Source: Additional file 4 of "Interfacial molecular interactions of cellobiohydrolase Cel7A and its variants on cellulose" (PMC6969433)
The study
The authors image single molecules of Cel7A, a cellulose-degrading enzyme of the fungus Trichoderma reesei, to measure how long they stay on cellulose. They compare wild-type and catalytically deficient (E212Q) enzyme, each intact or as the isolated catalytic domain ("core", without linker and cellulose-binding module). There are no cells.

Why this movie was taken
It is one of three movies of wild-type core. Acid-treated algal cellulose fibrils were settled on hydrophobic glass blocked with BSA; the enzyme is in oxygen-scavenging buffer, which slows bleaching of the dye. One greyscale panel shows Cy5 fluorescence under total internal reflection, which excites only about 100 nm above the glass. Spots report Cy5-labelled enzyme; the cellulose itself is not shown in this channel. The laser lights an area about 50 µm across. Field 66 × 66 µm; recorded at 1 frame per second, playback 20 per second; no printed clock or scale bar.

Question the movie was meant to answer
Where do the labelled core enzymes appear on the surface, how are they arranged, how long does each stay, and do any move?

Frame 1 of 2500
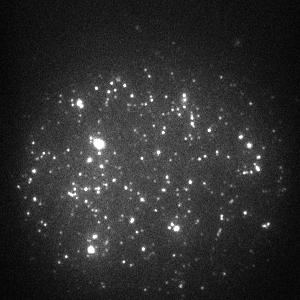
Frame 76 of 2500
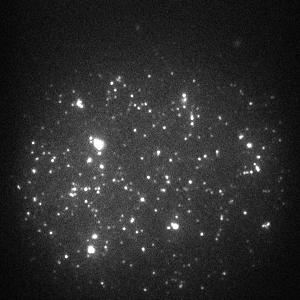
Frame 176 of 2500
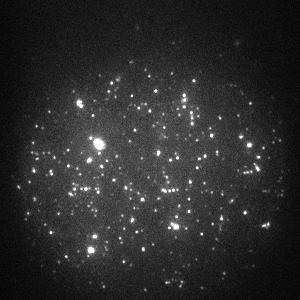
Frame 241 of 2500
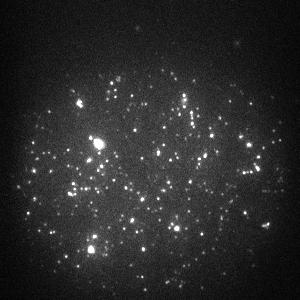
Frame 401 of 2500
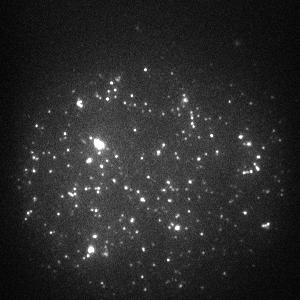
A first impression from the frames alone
One core creeps about 1.5 µm in one direction, several times faster than the reported cutting speed. Seen (recorded in the notes at closer sampling): the spot is still until about 60 s, then moves about 1.5 µm in small jumps by 145 s while a nearby spot stays fixed. This is nearly 20 nm/s, against an average of 3 nm/s and runs of tens of nanometres reported for processive Cel7A (PMC8390518). Inference: it may be sliding without catalysis, being carried by a shifting fibril or fragment, or a rare fast run. The pause followed by one-way motion is not what free diffusion on glass usually gives.

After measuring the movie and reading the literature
Enzyme core advances in hops, not a creep
In one of five movies, a single glowing enzyme spot advanced about 1.5 micrometres in about 80 seconds through abrupt steps of about 0.3 micrometres between resting places, which fits brief release and re-landing better than fast cutting, though neither was tested directly.

Two deciding tests could not be run: positions in every one-second frame (every fifth was decoded) and an image of the cellulose. The mechanism below is therefore inference.

The first reader saw a core enzyme near the lower margin stay still and then creep about 1.5 µm. The displacement is real, in one track of one movie. The spot holds near (152,271) px until about frame 61 and reaches 158.2-158.7 px by frames 131-151, net 1.45-1.50 µm; thirteen neighbours shifted only 0.01-0.14 µm. It is the most directed of 15,825 tracks, and none of 20 time-shuffled copies gave an equal chain.

"Creep" is misleading. The sampled positions form a staircase of about seven rests, some seen in only one or two samples, with steps of 0.24-0.44 µm, no spot at frames 81 and 96 and a faint one near 86. Dividing distance by time and comparing with a cutting speed therefore misleads: each step is several times a mean processive run (39 nm at 3.24 nm/s; PMC8390518). Cutting within rests is neither shown nor excluded.

The likeliest reading (about 50%) is release and re-landing nearby, a longer version of published Cel7A jumps averaging 49 nm. The core binds glass readily, and later detections trace no fibril under the path. I tested whether vanishing spots are followed nearby more often than chance. They are in five of five movies, including both of catalytically deficient core. But close spots can mask each other. Requiring longer steps and both sites dark in turn left 23 against 7.3 in this movie and little elsewhere: 9 against 4.0, 5 against 3.0, 4 against 1.8, 0 against 0.8. That control cannot test steps as short as the ones in this track. The support is partial.

The one-way order is weak evidence of guidance: five or six unbiased hops agree 3-6% of the time in one dimension, and this track was picked as the extreme. Sliding on an unseen fibril, a dragged fragment or particle (Fig. 9 shows a fibril shifting suddenly), and separate molecules landing in turn all remain open.

No comparable chain appeared in four other core movies, so one in five says nothing about catalysis. The authors mention rare movements; their example, file 10, is one 0.3-0.4 µm shift. This track is not in the text or six figures opened. Their lifetime code treats shifts under two pixels as no movement, so such steps could pass as one stationary enzyme (inference).

This is an ordinary kind of event, unusually long, and not evidence of fast processive cutting.

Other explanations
(1) Sliding or directed diffusion along a sparsely labelled fibril with pauses: about 17%. For: one-way curved path. Against: no fibril trace in later detections. 5 s sampling cannot separate it from hopping. (2) Loose fragment, fibril end or labelled particle being dragged: about 17%. For: WT-core fibrils do shift suddenly (Fig. 9) and unidentified surface particles are reported. Against: no neighbour moves with it. Cellulose not imaged, so not excluded. (3) Separate molecules lighting fixed sites in turn: about 13%. For: discrete sites, dark samples, changing intensity, short rests. Against: strip nearly silent for the next 2300 s; no equal chain in 20 shuffles, though shuffles ignore local clustering of binding and one generic chance hit arose in 6 E212Q shuffles. (4) Processive cutting: about 2%. 18 nm/s against 3.24 nm/s, and the advance is mostly in jumps; slow cutting within rests is neither shown nor excluded (slopes -0.7 to 3.4 nm/s from 3-11 points). (5) Drift or tracking error: about 1%.

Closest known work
Nearest: PMC8390518 (opened by passages). Qdot-labelled Cel7A on bacterial cellulose: static, processive (3.24 nm/s, 38.6 nm runs) and jumping molecules; jumps 48.6 ± 42.5 nm within 2 frames in 7.3% of molecules, read as dissociation and rebinding, search capped at 100 nm. Same: abrupt jumps between rests. Left as new: a single series of about six one-way steps of about 0.3 µm in a core without CBM. PMC13315674 (opened by passages): core lacking CBM shows no significant difference from intact enzyme in velocity, run length or processive fraction; no jump passage matched. PMC6969433 (source, opened): rare movement, file 10, one shift. Not opened, abstract openings only: PMC11616356 (Cel6B moves bidirectionally) and PMC4671060 (membrane C2 domains hop through solution and rebind).

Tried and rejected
Intermediate frames returned the nearest stored frame. A combined tracker and null run printed nothing and was split. Other top-ranked tracks were fixed neighbours, cluster flicker or the bright aggregate on kymographs. A spot at (162.9,273.7), frames 156-171, about 0.95 µm further on, cannot be tied to the same molecule. A relay test exceeded chance in 5 of 5 movies, but as support for hopping it was mostly rejected after the dark-in-turn control, which left a clear excess only in the main movie. A generic directed-track test is weak: one chance hit in six E212Q shuffles.

